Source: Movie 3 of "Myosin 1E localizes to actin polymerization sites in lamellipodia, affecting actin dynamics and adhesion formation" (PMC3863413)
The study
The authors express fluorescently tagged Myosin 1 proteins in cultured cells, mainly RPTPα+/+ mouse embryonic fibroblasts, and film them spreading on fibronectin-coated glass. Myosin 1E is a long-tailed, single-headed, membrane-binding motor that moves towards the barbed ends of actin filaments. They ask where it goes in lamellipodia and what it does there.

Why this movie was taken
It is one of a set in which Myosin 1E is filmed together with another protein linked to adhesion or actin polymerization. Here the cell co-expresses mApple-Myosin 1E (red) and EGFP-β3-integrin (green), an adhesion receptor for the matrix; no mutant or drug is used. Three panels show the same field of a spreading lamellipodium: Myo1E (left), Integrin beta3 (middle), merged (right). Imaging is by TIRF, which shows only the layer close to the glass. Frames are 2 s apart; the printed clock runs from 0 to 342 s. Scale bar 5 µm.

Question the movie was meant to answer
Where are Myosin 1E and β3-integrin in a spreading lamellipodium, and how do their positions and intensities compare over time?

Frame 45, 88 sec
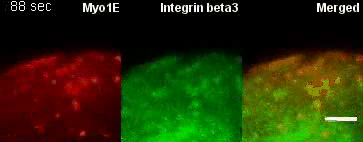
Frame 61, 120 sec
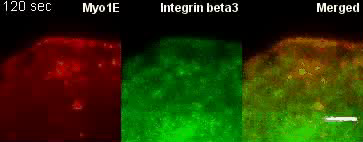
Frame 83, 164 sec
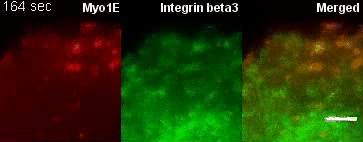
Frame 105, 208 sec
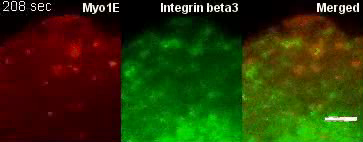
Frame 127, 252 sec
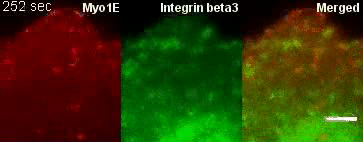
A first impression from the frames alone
Myosin 1E keeps returning to the place where the edge first broke, and the site changes from double-positive to nearly integrin-free. Seen: in the fixed-field close-ups, the Myosin 1E streak left behind the first break (88-96 s) becomes a patch and narrows by 164 s. Patches remain or reappear within about 1-2 µm of it at 174, 208, 234 and 272 s, and the late cluster at 282-342 s lies at or beside the same place. A second Myosin 1E spot next to it also stays nearly fixed from about 194 to 272 s. The notes called the late cluster new; the whole series suggests reuse of an existing zone. β3-integrin overlaps the zone at about 96-164 s but is dim there late. Inference: a break in the edge may leave a long-lived actin-membrane site that recruits Myosin 1E for about 4 min after β3 leaves. It could be a podosome-like actin spot, an endocytic hotspot, a membrane fold, or an adhesion that exchanges β3 for another integrin such as α5β1. Unrelated patches recurring nearby by chance remain possible.

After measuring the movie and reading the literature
A long-lived Myosin 1E patch, not edge-break memory
A patch of the motor Myosin 1E stays at one place under a spreading cell for over four minutes, but it was there before the edge line broke, other spots last as long, and its integrin becomes fainter rather than disappearing.

A fibroblast spreading on fibronectin leaves Myosin 1E spots behind its edge, many holding beta3-integrin. The first reader proposed that one place, where the bright tip line first broke, kept attracting Myosin 1E for about four minutes after beta3 had left. Two limits come first: this is one cell, and no marker tells what the patch is.

The site is real. In kymographs fixed to the glass, a Myosin 1E band sits near x73, y66 from about 75 s to the end. It passes a contrast threshold in 136 of 136 testable frames and is present in independently coded keyframes. It peaks near 178 s, sinks near 256 s and recovers at 272-318 s: one fluctuating patch, not repeated returns. The late signal is partly a new focus 0.6-0.9 µm nearer the edge.

Break memory is not supported. The streak is visible by 78 s; the gap opens about 82 s, 1.3-2 µm further out. At the first gap, later patches do lie behind the gap and not elsewhere, which fits the reader. But of four gaps scored by eye, that is the only clear case; one is partial and two show nothing. Over all columns tip weakness does not predict patch strength (r = 0.00). Nor is the life special here: 13 of 31 sites have runs of at least 120 s.

The site does not become nearly integrin-free. beta3 contrast falls from 33-35% to 18-24% but stays at or above the 97th percentile of interior positions, and bleed-through looks too small to explain it. Only the displaced late focus is beta3-poor (7-9%).

The best explanation is a long-lived example of the stationary early adhesions the authors describe. They report loss of correlation over time, plot a Movie 3 kymograph with a patch that dims and faintly returns, and circle what looks like this patch in Fig. S4A. They call the spots transient and do not discuss recovery. Myosin 1E rebounds occur at 8 of 15 sites, in 7 of 8 without a matching beta3 gain; one rises in both. I had no noise null for this, and choosing rebounds on red biases towards small green changes.

Against my reading, long runs are rare in the other movies: 1 of 98 sites, two movies being short. The long life may belong to this cell, beta3 overexpression, or image contrast.

What the late focus is remains untested: podosome-like actin, endocytosis and another integrin each need a marker. The nearest opened paper is the source itself; others place Myosin 1e/f at punctate adhesions or show minute-scale actin-integrin structures. What is left as new is small, and interest is low.

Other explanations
1. Edge-break memory (reader), about 7%. For: at the first gap later patches lie behind its columns and not elsewhere; Q lies behind the second central gap. Against: clear in 1 of 4 gaps, partial in 1, absent in 2; r = 0.00 over all columns at 40-160 s; streak seen by 78 s, before the ~82 s gap, and 1.3-2 µm behind it; the gap could instead follow from the patch.
2. Separate patches nearby by chance, about 15%, for the late focus only. For: displaced 5 px; early-late red map r = 0.29 is beaten at a 4 px shift (0.35), so exact reuse is not shown. Against: P itself is continuous.
3. Clathrin hotspot, about 5%. Paper: actin spots distinct from and earlier than clathrin (Fig. S3). The late focus was never tested.
4. Membrane fold or height change within the TIRF layer. For: the red inner background dips around 160-200 s. Against: PM-GFP lacks such dots (Fig. 1K, other cell and microscope). Could explain dips, not the site.
5. Compression artefact: rejected for persistence by keyframes; still limits small intensity changes.
6. Late beta3 at P is only red bleed-through: unlikely. Bright red site (134,81) gives G/R 0.08 at 120-164 s, against 0.37 at P late; the late focus (0.15) is close to that limit.

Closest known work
Nearest: PMC3863413 (opened; source). Same cells, probes and stationary double-positive puncta, with loss of correlation over time. Left as new: only that one such site lasts over 4 min and its Myosin 1E recovers with little beta3 gain.
PMC3206032 (opened, passages): ventral actin waves followed by integrin, integrin lifetime 6.9 min, also in mouse fibroblasts; these propagate, and Myosin 1E was not in the passages read.
PMC6425032 (opened, passages): Myosin 1e/f at Fc-receptor actin adhesions in macrophages; other receptor and cell.
PMC4728310 (opened, passages): beta3 puncta in spreading fibroblasts; no Myosin 1E in the passages read.
PMC4167701, PMC5708734, PMC7070051 (abstracts only, not opened): beta3 filopodial adhesions, cortical actin clusters, beta3 endocytosis at podosome-like adhesions; none mentions this sequence.

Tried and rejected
Break as origin: streak precedes the gap; 1 of 4 gaps clear, 1 partial, 2 none; r = 0.00. The first gap on its own favours the reader and is not dismissed. Exact-position reuse over the map: not shown. Q migrating into the late focus: Q is still detected near y51 at 282 s. Stale codec blocks: rejected. Green-to-red bleed: a beta3 site (x50,y44) has 60% green and 4% red late. Red-to-green bleed: small at (134,81), though strong green background there makes this approximate. P as unique in recovering: rejected, 8 of 15 sites rebound. Ten literature searches: no report of Myosin 1E returning to a tip break.

